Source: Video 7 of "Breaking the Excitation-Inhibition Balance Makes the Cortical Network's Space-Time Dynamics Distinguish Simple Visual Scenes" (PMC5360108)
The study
The authors stain the exposed left visual cortex of anaesthetised, paralysed adult female ferrets with a voltage-sensitive dye (RH1838 or RH1691), record with a 464-channel photodiode array at 1.6 kHz, and study excitation and inhibition while simple bars are shown.

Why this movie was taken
It is one of four maps, one per moving-bar scene. Here a bright 1° × 2° bar appears 10.5° below the centre of view and moves up 21° at 25.4°/s for 825 ms. One animal; signals usually average 8-12 trials. The hexagon is the recorded cortex (about 12 mm²); magenta lines are borders between areas 17, 18, 19 and 21. Colour is the time derivative of the dye signal (scale × 10⁻⁶): green, yellow, beige, red = significant net excitation; blue to black = significant net inhibition; light blue = not significant. Printed clock in ms, stimulus onset at 0; no scale bar. Identified by file number and caption; the frames do not name the stimulus.

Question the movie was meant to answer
Where and when, if at all, do net excitation and net inhibition change across the four areas with this stimulus?

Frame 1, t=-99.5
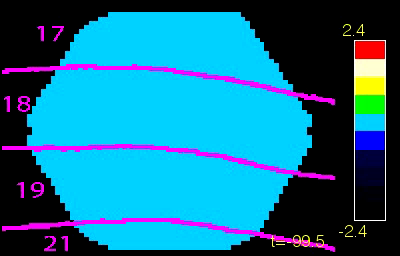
The ferret's visual cortex is at rest, with no stimulus-locked change yet: 99.5 ms before the bar appears, no part of areas 17, 18, 19 or 21 shows significant net excitation or inhibition. That does not mean the neurons are silent. Ongoing synaptic activity continues under anaesthesia, but it is not locked to the stimulus, so it mostly averages out across trials or stays below threshold.

The dye sits in cell membranes and reports population voltage, mainly from dendrites and axons in the upper layers. Its time derivative shows whether the local population is depolarizing (net excitation) or moving back toward rest or below it (net inhibition). A negative value could therefore come from GABAergic inhibition or from withdrawal of excitatory drive.

In ferrets, the thalamus drives areas 17 and 18 strongly; these areas feed 19 and 21, which send feedback in return. Other mapping work places the vertical midline of the visual field near the 17/18 and 19/21 borders. A bar moving upward near that midline should therefore probably engage successive sites along those borders. The experiment asks whether excitation follows the bar's retinotopic position, spreads ahead of it, or is countered by inhibition, and how the four areas are timed relative to one another.

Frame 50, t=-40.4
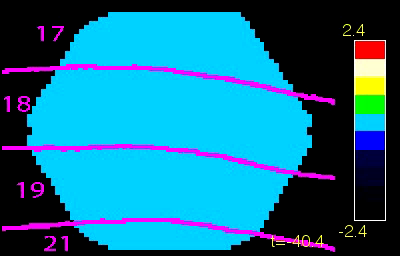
The four visual areas stay at baseline: from 99.5 to 40.4 ms before the bar appears, no site in 17, 18, 19 or 21 shows a significant net rise or fall in population voltage. The cortex therefore shows no detectable anticipation of the bar, as expected in an anaesthetised animal whose spontaneous fluctuations are not timed to stimulus onset.

Because the map shows the rate of change, this quiet would mean that the averaged membrane potential is not drifting detectably; it does not tell us how depolarized the neurons are. Excitatory and inhibitory synaptic currents are probably both flowing and roughly cancelling.

The quiet is suspiciously complete, however. Not one site crosses threshold at any moment here, nor before onset in the three companion scenes recorded with the same area borders. Ongoing activity should occasionally pass a statistical threshold, so this period probably served as the baseline or was masked. It is therefore weak evidence that slow drift is absent.

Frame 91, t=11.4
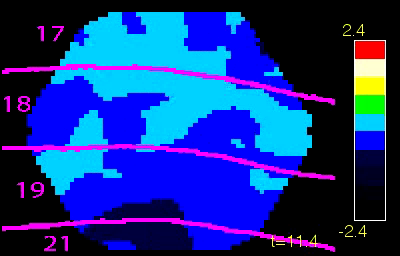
Membrane voltage is now falling across much of the cortex, but this is too early for the bar to be the likely cause. The first falling sites appear at -0.9 ms, just before the bar, covering about two thirds of the recorded part of 21 and little elsewhere. By 11.4 ms the decline fills 21, about four fifths of 19 and a little under half of 18 and 17, and it is strongest at the 19/21 border. No site shows net excitation.

In ferrets, spiking in the thalamic input layer of 17/18 rises only 20-30 ms after a visual transient (PMC4987378), and a thalamic volley should normally excite 17 and 18 first. In three companion scenes with the same area borders, at most a small part of 21 is falling at this time and almost nothing elsewhere. A drift common to every recording is therefore less likely than ongoing activity ebbing and incompletely averaged out in this set of trials, though drift specific to this set is possible. The decline need not involve GABA release.

The map is completely blank up to -3.4 ms, then fills within a few milliseconds, which supports the suspicion that pre-stimulus values were masked or used as baseline. The decline could therefore have begun earlier than it appears to.

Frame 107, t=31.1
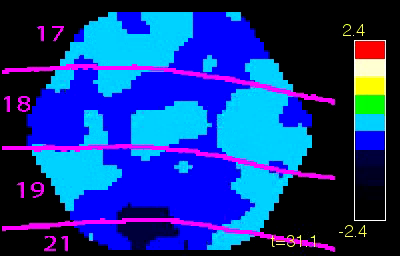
The fall in membrane voltage first extends along the 17/18 border, then begins to ease in areas 18, 19 and 21, and no site has yet turned to net excitation. Between 14 and 21 ms significant decline spreads through 18 just below the 17/18 border and further into 17. From about 24 ms it eases: the strongest decline, at the 19/21 border, contracts to a small core by 31.1 ms, parts of 19 return to non-significant values, and the falling part of 18 drops from 63% to 50% as its middle falls quiet. Area 17 stays at about 45%.

Because the map shows rate of change, the shrinking core means that these neurons are losing voltage more slowly, not that they have depolarized. Areas 18, 19 and 21 ease together, so the order does not single out a thalamic volley, which should act on 17 and 18 first. The regional shift fits ebbing ongoing activity or drift. A weak, subthreshold input by 31 ms cannot be excluded, especially in 18: in companion scenes with the same area borders, excitation first appears in 17 or 18 at about 24-29 ms.

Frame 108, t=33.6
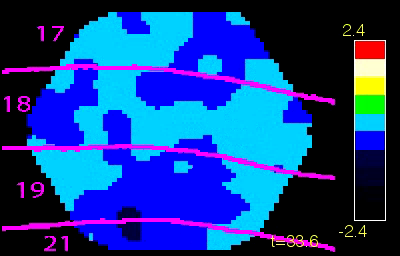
Area 18 is now losing voltage more slowly, and much of its middle has returned to non-significant values within 2.5 ms. Its two quiet zones have merged into one band, leaving the decline near the 17/18 border as an island, with other remnants toward the 18/19 border and at the edges. Area 17 barely changes and most of 19 is still declining, while the strongest decline at the 19/21 border shrinks to a small remnant. No site shows net excitation.

In carnivores, fast Y-type thalamic fibres drive 18 strongly, and a first weak volley could be starting to offset the decline. However, 17 has not eased alongside it, and 19/21 continues to ease too, so a general fading of the earlier decline explains the map equally well. Values near threshold can also switch over a wide area after only a small change in slope.

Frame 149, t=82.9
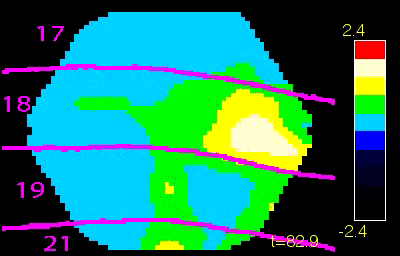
The bar has now reached the cortex: area 18 depolarizes first, and net excitation then spreads through it and appears in 19 and 21. The early decline fades almost completely by 48 ms, as a tiny rise appears in 18 beside the 18/19 border, toward one flank of the recorded cortex. Two small patches there fuse by 61 ms and steepen by 66 ms, as expected if thalamic and local excitatory synapses recruit each other, and the rise then edges across the 18/19 border.

By 73 ms, separate small sites rise in 21 and near the 19/21 border, so inter-areal axons probably contribute alongside contiguous spread. The sharpest expansion follows, across 18 and through 19. The bar moves only about 0.25° in those 10 ms, so lateral or feedback axons probably carry excitation beyond its direct input.

Area 17 joins only at its border with 18, and no site shows net inhibition now. The 17/18 and 19/21 borders, which map the vertical midline of view in ferrets (PMC3691547), therefore do not lead this onset.

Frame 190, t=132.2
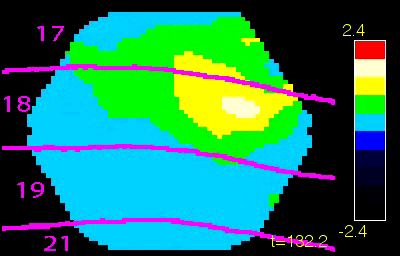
Excitation is now leaving areas 19 and 21 and moving across area 18 into 17. Depolarization first steepens in 18, 19 and 21, while it only widens in 17: by 92.7 ms a fast-rising strip reaches from 21 up into 19, and the steepest rise in 18 is largest around 95-105 ms. Areas 19 and 21 then stop rising almost together, mostly between 107 and 117 ms, without turning to net inhibition. Their neurons have probably reached a depolarized plateau, where recruited inhibition balances excitation, rather than repolarized.

Meanwhile the steepest rise in 18 shrinks and shifts from the 18/19 border toward 17, while excitation fills about three quarters of 17. The centre of excitation in 17/18 moves about half a millimetre across 18 and about as far along the borders, away from the flank where it began. The bar moves only about 1.25° in this time, mainly in elevation. The shift along the borders could include retinotopic tracking, as upward bars are mapped successively along them (PMC3691547), but the shift across 18 is not simple tracking. Feedback from 19/21, known in ferrets, fits this order, but lateral spread within 18 and slower thalamic drive to 17 remain possible. The 17/18 border is engaged late.

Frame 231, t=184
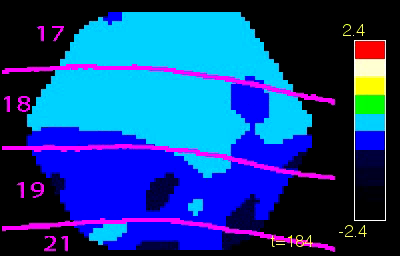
Areas 19 and 21 now swing into net inhibition, which then reaches into area 18 as excitation dies out there and in 17. Small falling sites in 19 at 140-142 ms spread widely by 152 ms, with another focus at the 19/21 border, while 17 and 18 are still depolarizing. That rise ends in 17 by 167 ms and in 18 by 172 ms. By 184 ms the decline fills most of 19 and 21, steepens locally and crosses the 18/19 border. In 18, a separate patch appears by 174 ms near the earlier steepest rise, then links to it.

The roughly 30 ms of non-significant change in 19/21 before this fall supports the plateau I proposed. Because the bar is still moving, its disappearance cannot explain the decline. Feedback from 19/21 onto inhibitory interneurons could carry it into 18, but locally recruited GABAergic inhibition, or drive fading as the bar leaves receptive fields, is also possible. The pre-response decline also favoured 19/21, but the new fall starts away from its steep core, none of which is falling at 147 ms and only half by 162 ms. Simple resumption of the earlier drift is therefore unlikely.

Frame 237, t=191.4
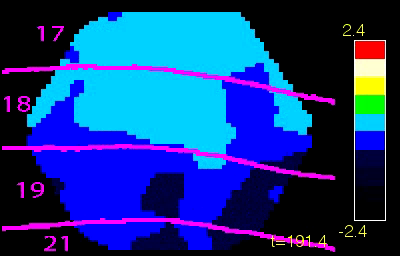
Net inhibition is deepening in areas 19 and 21 and pushing further into 18, so membrane voltage there is falling faster as well as over a wider area. The steep decline at the 19/21 border extends through 19 to the 18/19 border within 7 ms, a second core in 19 grows to meet one in 21, and the last quiet pocket in 21 disappears.

In 18, the link from 19 widens into a broad column that just crosses into 17. On the opposite flank, an isolated site appears at 188.9 ms and joins the decline rising from 19 by 191.4 ms. Such islands suggest feedback axons or locally recruited interneurons rather than purely contiguous spread, although uneven threshold crossing could also produce them.

The middle of 18 and most of 17 show no significant change, so they probably still hold a plateau. The bar moves only about 0.2° here, too little for its displacement alone to explain this expansion readily, though delayed loss of excitatory drive remains possible.

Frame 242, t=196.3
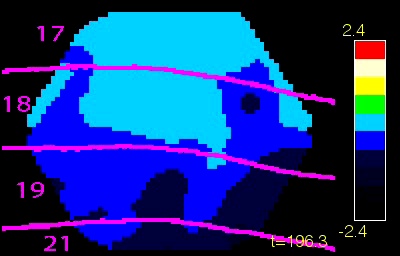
Areas 19 and 21 now repolarize more steeply as one zone, and area 18 develops its own centre of rapid decline. The two steep cores in 21 merge by 193.8 ms, and the core in 19 then broadens across the 19/21 border. In 18, a small steep focus appears at 193.8 ms near the 17/18 border and grows by 196.3 ms, inside the column of decline that began as a separate patch. Slower-falling cortex separates it from the steep zone in 19, so simple contiguous spread is unlikely. Local GABAergic interneurons, perhaps recruited by feedback axons, could produce such a focus, but so could faster loss of excitation where the earlier response was strong.

On the opposite flank, the decline rising through 18 joins a small falling patch in 17. The middle of 18 and most of 17 still show no significant change, consistent with a remaining plateau. The bar moves only about 0.12° here, so deepening inhibition probably reflects delayed circuit dynamics more than its immediate displacement.

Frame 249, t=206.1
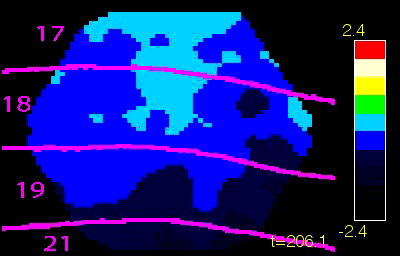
Net inhibition now spreads through most of area 18 and into much of 17, ending the plateau there except in a central strip crossing the 17/18 border and the far part of 17. The advance comes from both flanks and is uneven: a falling island in 17 at 198.7 ms joins the decline from 18 by 201.2 ms, then a wide sector of 18 and neighbouring 17 on the opposite flank tips over by 203.7 ms.

Areas 19 and 21 still lead in depth. Steep decline fills the recorded part of 21 and crosses from 19 into 18, where the separate steep focus enlarges but remains apart.

The order 19/21, 18, 17 fits feedback recruiting local inhibitory interneurons. However, much of 17 and 18 turns negative about 30 ms after its rise ended, a lag like that in 19/21, so each area could be running its own delayed inhibition or loss of excitation. The bar moves only 0.25° here. Near-threshold slopes may exaggerate the sudden spread.

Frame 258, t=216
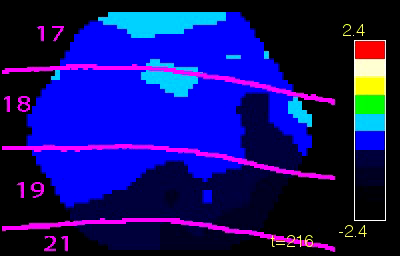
Net inhibition now dominates all four areas, and the last plateau in areas 17 and 18 is collapsing. The middle of 18 tips into decline first. By 211.1 ms the falling cortex from both flanks has met across 17, cutting off a quiet island on the 17/18 border from the far part of 17. That island then shrinks by about a quarter, more slowly than the plateau around it collapsed. Its neurons are holding longest, perhaps because the rise moved late toward this border, but their balance of excitation and inhibition is not stable.

The steep focus in 18 joins the steep zone from 19 by 213.5 ms, leaving a continuous column of rapid repolarization from 21 nearly to the 17/18 border. It began separately, so the merger suggests local inhibition linking up with spread from 19, though faster loss of excitation could do the same. The slower wedge in 19 closes to a remnant, while parts of 19 and 21 steepen further.

The bar is still about 5° below the centre of view, so this broad decline is not a response to its disappearance. The derivative cannot show whether voltage has fallen below rest.

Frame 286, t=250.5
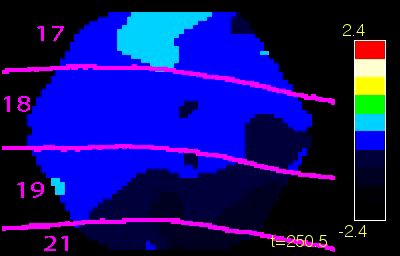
Net inhibition reaches its greatest extent and steepness and then begins to ease in areas 19 and 21, while a central strip of 17 stops losing voltage. Almost all of 18, 19 and 21 is falling by 223 ms. Rapid repolarization peaks between about 228 and 236 ms, when it fills 21 and 69% of 19, then recedes to 59% of 19 by 250.5 ms as the deepest core near 21 also shrinks. By 248 ms a first small site at the edge of 19 has levelled off.

The quiet island on the 17/18 border vanishes almost completely by 223.4 ms. By 226-228 ms, however, quiet cortex extends from the far part of 17 to that border, then widens. These neurons have probably reached a new balance of excitation and inhibition, perhaps aided by continuing thalamic drive, but none shows net excitation.

In 18, the steep column retreats from the 17/18 border toward 19, while a small steep spot appears mid-area by 248 ms.

Decline in 19/21 has now lasted about 100 ms, longer than its rise. That favours sustained inhibition, possibly feedback-driven, but lost excitation or slow drift could also prolong it. The bar, having moved only about 0.9°, remains below the centre of view.

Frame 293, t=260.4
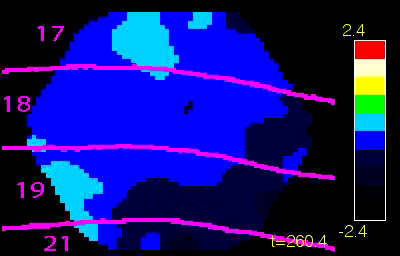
Areas 19 and 21 are coming out of net inhibition, beginning at one flank. A quiet site at the edge of 19 enlarges by 255.4 ms and reaches 21 by 260.4 ms, with a small companion at the 18/19 border. The steep zone withdraws from this flank and from the 18/19 border, and its deepest core in 19 disappears almost completely.

These neurons have stopped losing voltage measurably but are not yet depolarizing. GABAergic inhibition may be waning, or repolarization may be slowing as voltage nears a new balance.

Recovery is not global: on the opposite flank, steep decline in 18 extends toward the 17/18 border after 255.4 ms, while the steep remnant mid-18 nearly vanishes. The quiet strip in 17 splits but just crosses into 18. Because the bar moves only 0.25°, local differences in inhibition or remaining excitation probably explain this unevenness better than its displacement, though near-threshold slopes may exaggerate it.

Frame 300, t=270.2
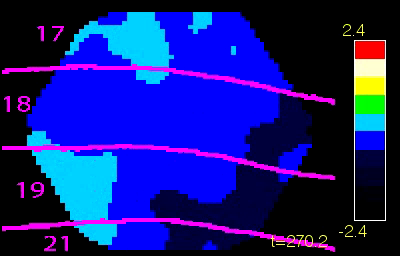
Areas 19 and 21 keep coming out of net inhibition, and recovery now moves through both together. The quiet cortex in 19 joins its companion across the 18/19 border by 262.8 ms, then widens through 19 and 21. The steep decline retreats ahead of it toward the opposite flank, by roughly half a millimetre in 10 ms, judging from the recorded area. Lateral axons could carry a change that fast, but neighbouring sites whose inhibition wanes at slightly different times would produce the same apparent front.

Area 17 recovers separately: a new quiet site at its edge appears by 265.3 ms and links to the central strip by 270.2 ms. In 18, the mid-area steep remnant is gone by 262.8 ms, and the flank's steep zone no longer advances, so its earlier extension was brief.

No site shows net excitation, so voltage is levelling off rather than rebounding. Most of 18 is still repolarizing, which argues against one wave of recovery from 19 to 17.

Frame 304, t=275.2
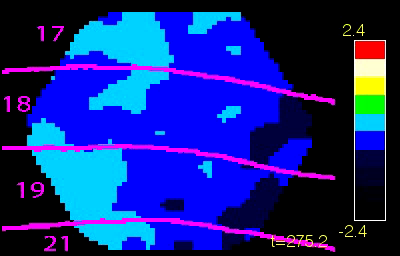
Net inhibition is now breaking up locally in areas 18, 19 and 21 rather than simply retreating along one front. The steep decline linking 19 and 21 fragments by 272.7 ms, leaving shrinking remnants in 19 and 21 plus a flank zone in 19. By 275.2 ms that zone has also pulled away from the steep decline in 18, which itself changes little.

Area 18 now joins the recovery: quiet cortex extends from the 17/18 border into it, while a separate site appears by 272.7 ms and grows. Another quiet site opens in 19 by 275.2 ms, well ahead of the main quiet zone. Such islands weaken the lateral-wave explanation I raised earlier and favour inhibition waning, or voltage approaching a new balance, at locally different times; uneven threshold crossing could still contribute.

No site shows net excitation, so voltage is still levelling off rather than rebounding. The bar moves only about 0.13°, too little to explain such scattered recovery readily.

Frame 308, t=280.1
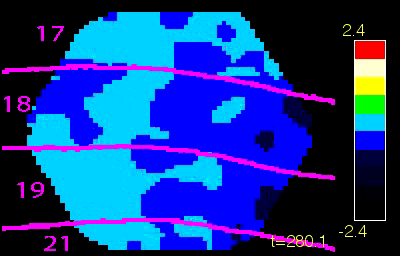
Net inhibition is now ending across all four areas at once, as levelled-off cortex links from 17 through 18 into 19 and 21. The quiet branch in 18 grows toward the 18/19 border by 277.6 ms and merges with the quiet zone of 19 by 280.1 ms. More of 17 stops falling in that last step, while the island in 19 joins the main quiet zone and a new one opens at the 19/21 border. Rapid repolarization also collapses: the steep zone in 18 splits by 277.6 ms, and only small remnants persist there and at the flank of 19.

Areas 19 and 21 began falling about 35-50 ms before much of 17, yet all are levelling off together. This argues against a fixed-duration inhibition in each area and is compatible with a shared loss of inhibitory drive through reciprocal connections. Alternatively, 17, which depolarized less steeply, may simply have had less voltage to lose, or renewed excitatory drive from the approaching bar may be offsetting the decline everywhere. No site shows net excitation, so there is still no rebound.

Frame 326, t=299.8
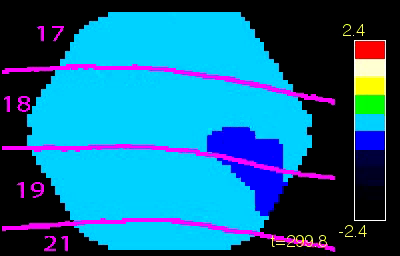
Net inhibition ends across almost all of the recorded cortex, leaving one persistent zone that spans the 18/19 border. Area 17, area 21 and the far flank of 18 stop falling almost entirely by 285 ms, most of 19 follows by 290 ms, and the last rapid repolarization is gone by 287.5 ms. The remaining zone shrinks quickly until about 295 ms, then more slowly, to about a tenth of 18 and of 19.

This near-synchronous end is compatible with a shared loss of inhibitory drive, or with new excitation from the approaching bar offsetting the decline, but the lasting zone shows it is not uniform. The zone is not simply where the fall was steepest: the steep site in 18 near the 17/18 border outlasted the others, yet has levelled off. Neurons across the 18/19 border probably represent neighbouring visual-field positions and are interconnected, so they could share prolonged inhibition or delayed loss of excitation.

No site shows net excitation although the bar is still moving, about 3° below the centre of view; a weak rise could go unmarked on the stepped scale. Voltage has therefore probably reached a new balance, at a level the derivative cannot reveal.

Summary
Thalamic input depolarizes areas 17 and 18, and reciprocal axons link these to 19 and 21. Dye slope reports whether each population gains or loses voltage. Before the bar, no significant change appeared, probably because that period was masked or served as baseline. A broad decline, strongest at the 19/21 border, appeared at -0.9 ms, too early for a visual response, and had almost faded by 48 ms.

Area 18 then depolarized beside the 18/19 border from about 46 ms. Excitation grew there from 58 ms, appeared at separate sites in 21 and near the 19/21 border by 73 ms, and later filled much of 17. Areas 19 and 21 stopped rising mostly by 107-117 ms, 17 and 18 by 167-172 ms. After a plateau of roughly 30 ms, net inhibition began in 19 at 140 ms, spread through 19/21, entered 18 and reached most of 17 by 216 ms. It was steepest around 228-236 ms and ended almost everywhere by 290 ms, except across the 18/19 border.

The recording continues beyond the last note, to 830 ms. As the bar nears the centre of view, a second, steeper excitation starts in 18 near the 17/18 border at 322 ms, enters 17, and reaches 19 and 21 from about 370-380 ms. It moves about 1.4 mm along the 17/18 border between 344 and 492 ms, with a weaker companion along 19/21. Net inhibition follows behind it, starting in 18 at 445 ms. A last excitation at the far flank, with a broad rise in 19 near 650 ms, is again followed by decline.

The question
The movie answers where and when clearly. Both signs change in all four areas, in repeated cycles of excitation followed by inhibition. The first cycle is a broad response to the bar's appearance: excitation from about 46 to 172 ms, starting in 18 and strengthening late in 17 (82.9, 132.2 ms), then net inhibition from 140 ms, leading in 19/21 and spreading to 18 and 17 (184, 196.3, 216 ms), waning by 260.4 ms with a remnant at 299.8 ms. From 322 ms excitation instead advances along the 17/18 and 19/21 borders, as expected for an upward bar on the vertical midline (PMC3691547), with inhibition trailing. The movie cannot separate GABAergic inhibition from lost excitation, or prove feedback. It covers one animal, its scale could hide weak rises, and its early decline (33.6 ms) makes weak, early changes uncertain.

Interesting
1. In the first cycle excitation begins in 18, but net inhibition spreads first in 19/21. Three companion scenes with the same area borders also show first-cycle decline spreading sooner in 19/21 than in 17/18. In the second cycle, however, inhibition starts in 18 at 445 ms, before 19 and 21, so 19/21 need not lead. Feedback could recruit interneurons after stimulus onset, while local inhibition or lost drive trails the moving bar. I am confident of the order, less so of the cause. Cool or optogenetically silence 19/21 and ask whether only the first decline in 17/18 is delayed or lost; record inhibitory conductance intracellularly.

2. First-cycle net inhibition starts about 35-50 ms apart in 19/21 and much of 17, yet ends nearly together, around 277-283 ms. This could mean shared withdrawal of inhibitory drive, less voltage to lose in 17, or returning excitation, which becomes significant at 322 ms, offsetting the decline. Confidence is moderate, because near-threshold slopes can exaggerate synchrony. Compare raw voltage traces and vary bar speed and contrast.

3. Voltage falls before a visual response is possible. None of the three companion scenes shows so broad an early decline, so incompletely averaged ongoing activity is likelier than a drift common to all recordings. The later inhibition starts away from the early steep core, so it is probably not the same process. Confidence is moderate. Test blank trials, randomized onsets and single trials sorted by starting state.

